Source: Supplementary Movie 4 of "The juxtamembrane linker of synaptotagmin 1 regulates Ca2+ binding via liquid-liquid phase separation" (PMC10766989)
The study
The authors work on synaptotagmin 1 (syt1), a calcium sensor of synaptic vesicles. They purify its cytoplasmic part, including the linker that sits next to the membrane anchor, and ask how the protein associates with itself, using simulations, test-tube assays and cells.

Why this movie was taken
It is one of the tests of the physical nature of the round bodies, called droplets by the authors, seen in solutions of the purified protein. There are no cells. The protein is syt1 residues 80–421 joined to a monomeric GFP (green, brighter where there is more protein), at 3 µM with 3% PEG 8000, a crowding agent, in buffer near pH 7.4 with 100 mM NaCl at room temperature. The droplets have settled on a coverslip and are imaged on an Airyscan confocal microscope with a 63x oil objective. Single panel; the printed clock runs from 0 to 95 s. The matching figure gives a 2 µm scale bar; the length of the bar in the movie itself is not stated.

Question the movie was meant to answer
How do neighbouring droplets behave over about a minute and a half, in position, shape and brightness?

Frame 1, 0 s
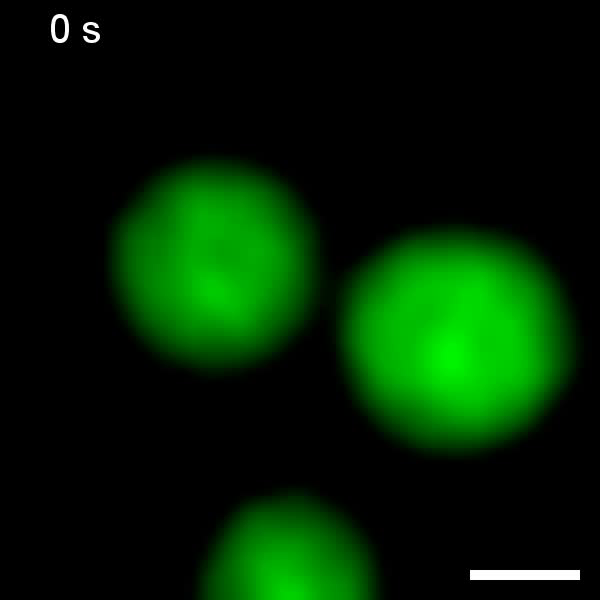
Purified syt1 has separated into protein-rich bodies within a dilute solution, with no membrane, vesicle or cell to organise it. In a neuron, syt1 is anchored in the synaptic vesicle, and its tandem C2 domains bind calcium and acidic lipids to trigger release. This fragment lacks the anchor but keeps the charged linker and both C2 domains, so many weak contacts between molecules could hold it together, while PEG favours association by excluding volume. The movie probes whether these bodies are liquid. Liquid droplets that touch should merge and relax into one sphere under surface tension, whereas gels or solid aggregates should stick and keep their outlines.

At the start, two droplets lie side by side, separated by a narrow dark gap, and a third lies farther off, cut by the field edge. The complete pair have nearly circular outlines about two bar lengths across, as surface tension would produce, though roundness alone does not prove fluidity. GFP signal fills their interiors and is near black outside, so syt1 is strongly concentrated in them. One of the pair is brighter, which could mean denser protein but may only reflect its size or height relative to focus; the faint internal mottling is too weak to establish substructure. No contact or neck is resolved yet.

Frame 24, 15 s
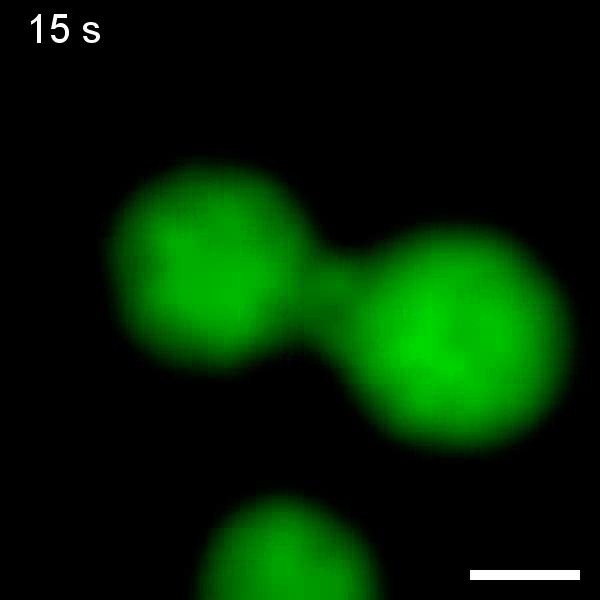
The two syt1 droplets have begun to coalesce. A faint protein bridge spans the gap by 5 s, then thickens and brightens until, at 15 s, the neck is nearly a scale bar wide. Protein is probably flowing into it because surface tension lowers the pressure where the neck curves inward, so the bridge fills rather than staying a point contact. This favours a liquid over rigid particles that merely stick, though a soft gel could also form a neck, and full rounding is still needed.

The droplet centres and far edges have barely moved, so material has bridged the gap before the bodies draw together. Adhesion to the glass may be holding them, and contact may have begun just outside the focal plane. Growth over seconds suggests a viscous, weakly tensioned condensate. The neck's lower signal probably reflects its thinness. The larger droplet's core dims by about a tenth while the smaller one holds steady and the pair's summed GFP signal does not fall, so general bleaching fits poorly. Protein moving toward the neck could contribute, but the separate droplet fluctuates as much from image to image, so a focus change could look the same.

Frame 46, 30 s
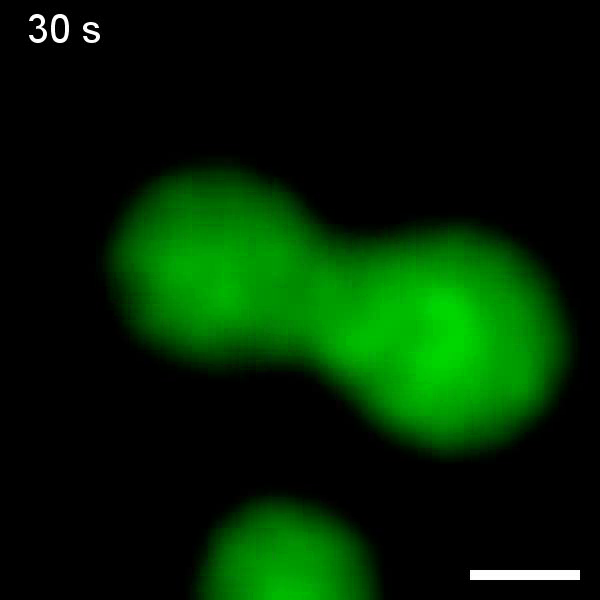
The two syt1 droplets keep coalescing: their neck broadens from just under one bar length to about 1.2 by 30 s, and its signal rises almost to that of the smaller droplet. The notch on each side becomes shallower, so the pair now shares one continuous, peanut-shaped surface. Continued widening weakens the idea of a gel whose elasticity halts fusion once a small bridge forms, although a slowly yielding gel remains possible. The neck gained more width in the first 15 s than in these, as expected if surface tension drives the flow, because its pull weakens as the inward curve opens out.

The far ends have still hardly moved, so protein is probably being redistributed locally, from the facing sides into the neck, with viscosity or adhesion to glass delaying overall shortening. The smaller droplet dims slightly while the separate one does not, so bleaching alone fits poorly; some drainage into the neck is possible, but a focus or height change could look the same.

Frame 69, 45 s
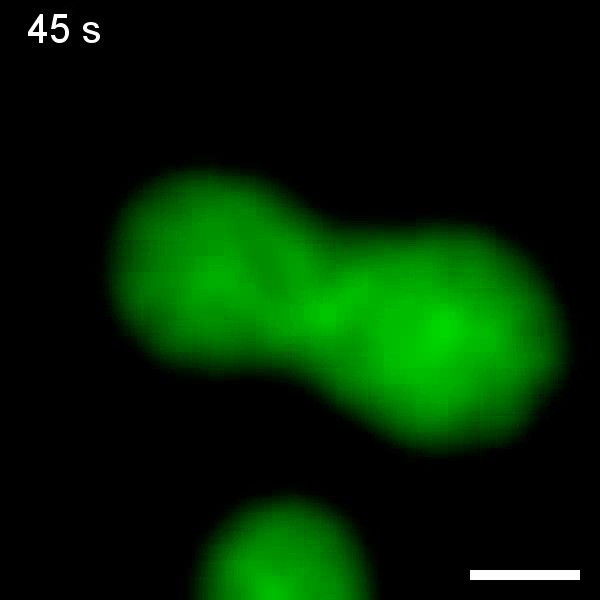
The joined syt1 droplets keep relaxing, slowly: the neck widens from about 1.2 to roughly 1.4 bar lengths, and both notches become shallower, though two lobes remain. Surface tension is still reducing the shared surface, so the bridge has not locked at a fixed width, as a strongly elastic gel's would. Neck signal now exceeds that of the smaller lobe, probably because the bridge has thickened in depth as well as width; this weakens any picture of a thin sticky contact.

The larger lobe's far end has begun to move inward, but the whole body is only about 2% shorter, so overall rounding lags behind neck filling. Many freshly formed protein condensates of micrometre size fuse within seconds, so this pace suggests high viscosity relative to surface tension, drag from the glass, or partial gelation. Brighter patches in the larger lobe shift between time points without a consistent path, so they cannot be read as flow or mixing.

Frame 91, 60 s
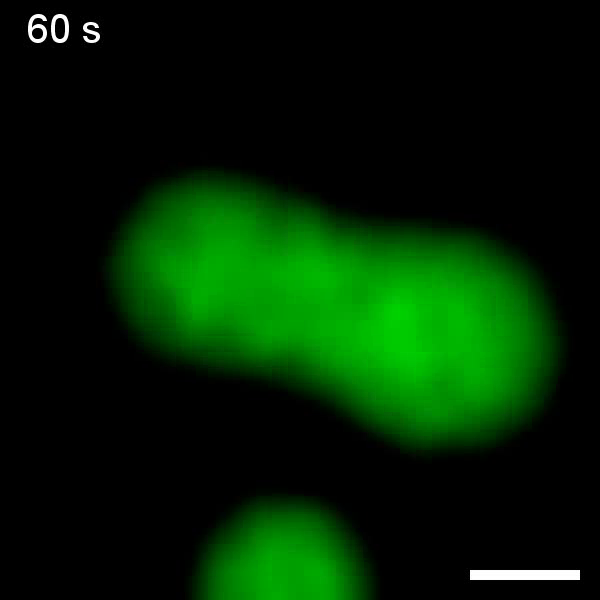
The fused syt1 droplets keep smoothing into one body. Between 45 and 60 s the neck widens from about 1.4 to roughly 1.5 bar lengths, approaching the width of the smaller lobe. Both notches flatten into shallow dips, so the peanut is straightening toward a blunt, tapered rod, with a slight waist left. Surface tension is probably still pulling protein into the remaining inward curves. The neck has not stalled even as that curvature, and so the driving force, weakens; this further disfavours a gel stiff enough to hold its shape, though not slow viscoelastic yielding.

Both far ends now draw in, each by about 0.05 of a bar length, which takes 2-3% off the body's length. The separate droplet keeps its place and rounded outline, so drift or focus cannot easily explain the reshaping. This is the end-to-end shortening expected of a liquid, but it still lags the neck, consistent with high viscosity or adhesion to glass. GFP signal runs through the neck at or slightly above the smaller lobe's level with no persistent seam, showing continuous protein but not proving that the two pools have mixed.

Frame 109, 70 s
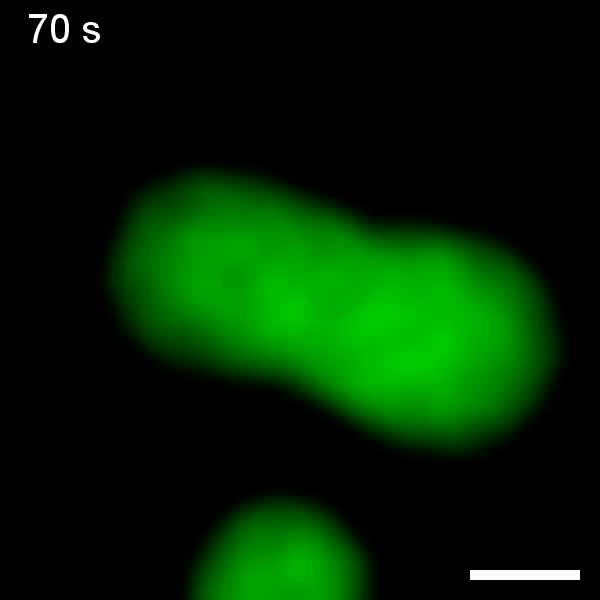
The fused syt1 body keeps relaxing at its waist. Over these 10 s the neck widens from about 1.54 to 1.65 bar lengths, close to the pace of the preceding 15 s, and the dips on both sides become a little shallower. Surface tension is therefore probably still pulling protein into the remaining inward curves. With so little curvature left there, a stiff gel should have stalled by now, whereas a viscous liquid or a slowly yielding gel should continue.

The far ends have not drawn in measurably, so the neck and the ends are not relaxing in step, as if glass held the ends. The body is still about four bar lengths long, whereas two free spheres of the starting sizes would merge into one roughly 2.5 across, so most of the end-to-end relaxation remains. GFP signal stays continuous through the neck. A brighter patch there at 65 and 70 s might be locally thicker or denser protein, but the separate droplet also shows shifting patches, so it is no evidence of directed flow or mixing.

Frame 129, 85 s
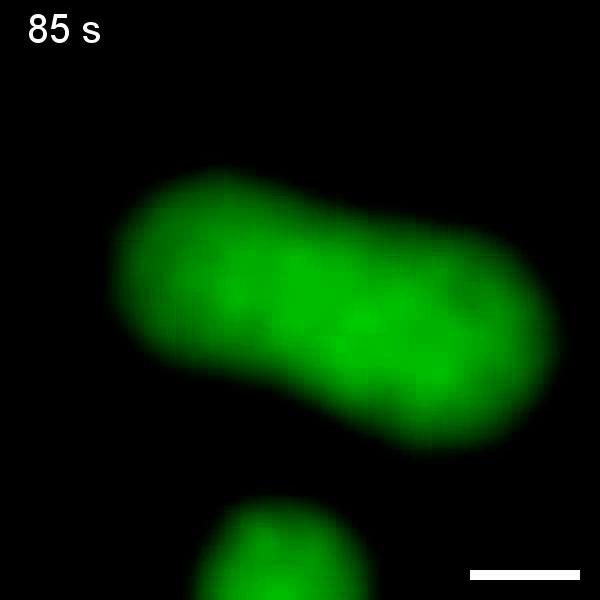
The fused syt1 body now relaxes much more slowly. The neck only edges from about 1.65 to 1.68 bar lengths in 15 s, having come close to the smaller lobe's width. The flank facing away from the separate droplet flattens a little further until it is almost straight by 85 s, while the opposite flank keeps a shallow dip. Less inward curvature at the neck leaves less capillary drive there, so slowing is expected even for a liquid; the uneven filling may reflect local adhesion to glass or the body's unseen shape in depth.

The ends draw in by only about 1%, most of it by 75 s, leaving the body about four bar lengths long. Protein still filling the neck therefore probably comes from nearby, perhaps from thicker parts of the lobes. Partial gelation or pinning would also slow the reshaping, so a very viscous liquid, a slowly yielding gel and a pinned droplet all still fit. GFP signal in the neck is now at least as bright as in the larger lobe, though focus and thickness affect it and mixing remains untested.

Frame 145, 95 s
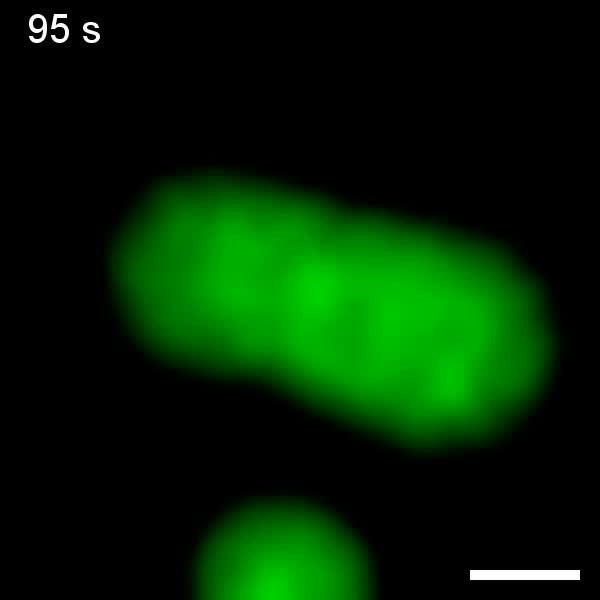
The fused syt1 body barely changes over these last 10 s. Its neck edges from about 1.68 to 1.73 bar lengths, level with the smaller lobe, one flank is almost straight, and the flank facing the separate droplet keeps a shallow dip. Little inward curvature is left to drive flow, so slowing is expected, and the movie ends before rounding.

The body is still about four bar lengths long, only 5-8% shorter than at the start. Earlier notes let high viscosity alone explain this, but viscosity would slow neck filling and shortening together: idealised free liquid pairs with this neck should already be about 13-19% shorter. They should also lose area in cross-section, whereas the imaged section has grown by about 4% since 10 s. Adhesion to glass, probably with some spreading, now fits better, though viscoelasticity may contribute.

Overall, touching droplets join into one continuous body while the isolated one stays put, which supports a slow, liquid-like condensate over rigid aggregates. Shifting bright patches occur in both bodies and do not reveal mixing; photobleaching one lobe would test that.

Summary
Purified syt1 lacking its membrane anchor separates into protein-rich bodies in dilute, crowded solution. Many weak contacts, probably involving the charged linker and C2 domains, could hold them together, with PEG favouring association. At 0 s two nearly round droplets lie side by side across a dark gap, and a third lies apart. A faint protein bridge appears by 5 s and is almost one scale bar wide at 15 s. Surface tension probably drives protein into its concave sides: the neck reaches about 1.2 bars at 30 s, 1.5 at 60 s and 1.65 at 70 s, then slows markedly as curvature is lost, ending near 1.7. By 95 s the pair is one blunt body with one nearly straight flank and one shallow dip. Its length falls by only 5-8%, mostly between 30 and 75 s, and stays near four bars, so neck filling far outpaces shortening. Adhesion to glass probably holds the ends. The isolated droplet stays put and rounded, so drift or focus alone cannot explain the fusion.

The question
Neighbouring droplets that meet join and smooth into one continuous body while their far ends move little. The 0, 30, 60 and 95 s frames show separate droplets, a peanut shape, a shallow waist and a blunt rod. GFP signal fills the neck until it is at least as bright as either lobe, and the larger droplet's initial excess fades. The pair's summed signal does not fall, so redistribution, focus or thickness explains this better than bleaching. The movie clearly shows coalescence and argues against rigid aggregates, but it only partly establishes the physical state: rounding is incomplete, mixing between the lobes is untested, there is one fusion event, and slow viscoelastic yielding remains possible. In separate photobleaching tests, droplets of this syt1 fragment recovered 84% of their signal with a half-time of 64 s (PMC13598225), so their protein is mobile, though slowly.

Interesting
First, the neck fills with little end-to-end shortening. Syt1 condensates may wet and pin to glass, since viscosity alone should slow both, and the imaged section grows slightly where a free pair's should shrink. Other condensates adhere to and spread on poorly passivated glass (PMC11145189). I am moderately confident. Side views from z-stacks, and fusion on passivated glass or between optically trapped droplets, would test this.

Second, a bridge crosses a visible gap without the droplet centres approaching. Contact might begin in another plane, or through a thin protein film on the glass. Confidence is low because only one plane is shown. Fast volumetric imaging or total internal reflection microscopy of the glass surface would distinguish these.

Third, relaxation is unfinished after 95 s, whereas four other condensates, compared at 3 µm radius, fused in about 0.03 to 1.8 s (PMC8514506). Syt1 contacts may be long-lived, or the droplets may be ageing toward a gel; the photobleaching recovery argues against full arrest. The slowness is clear, but its cause is uncertain because of adhesion. Microrheology, and trapped-droplet fusion at different ages, salt and calcium levels, would separate them; two-colour droplets would reveal mixing.

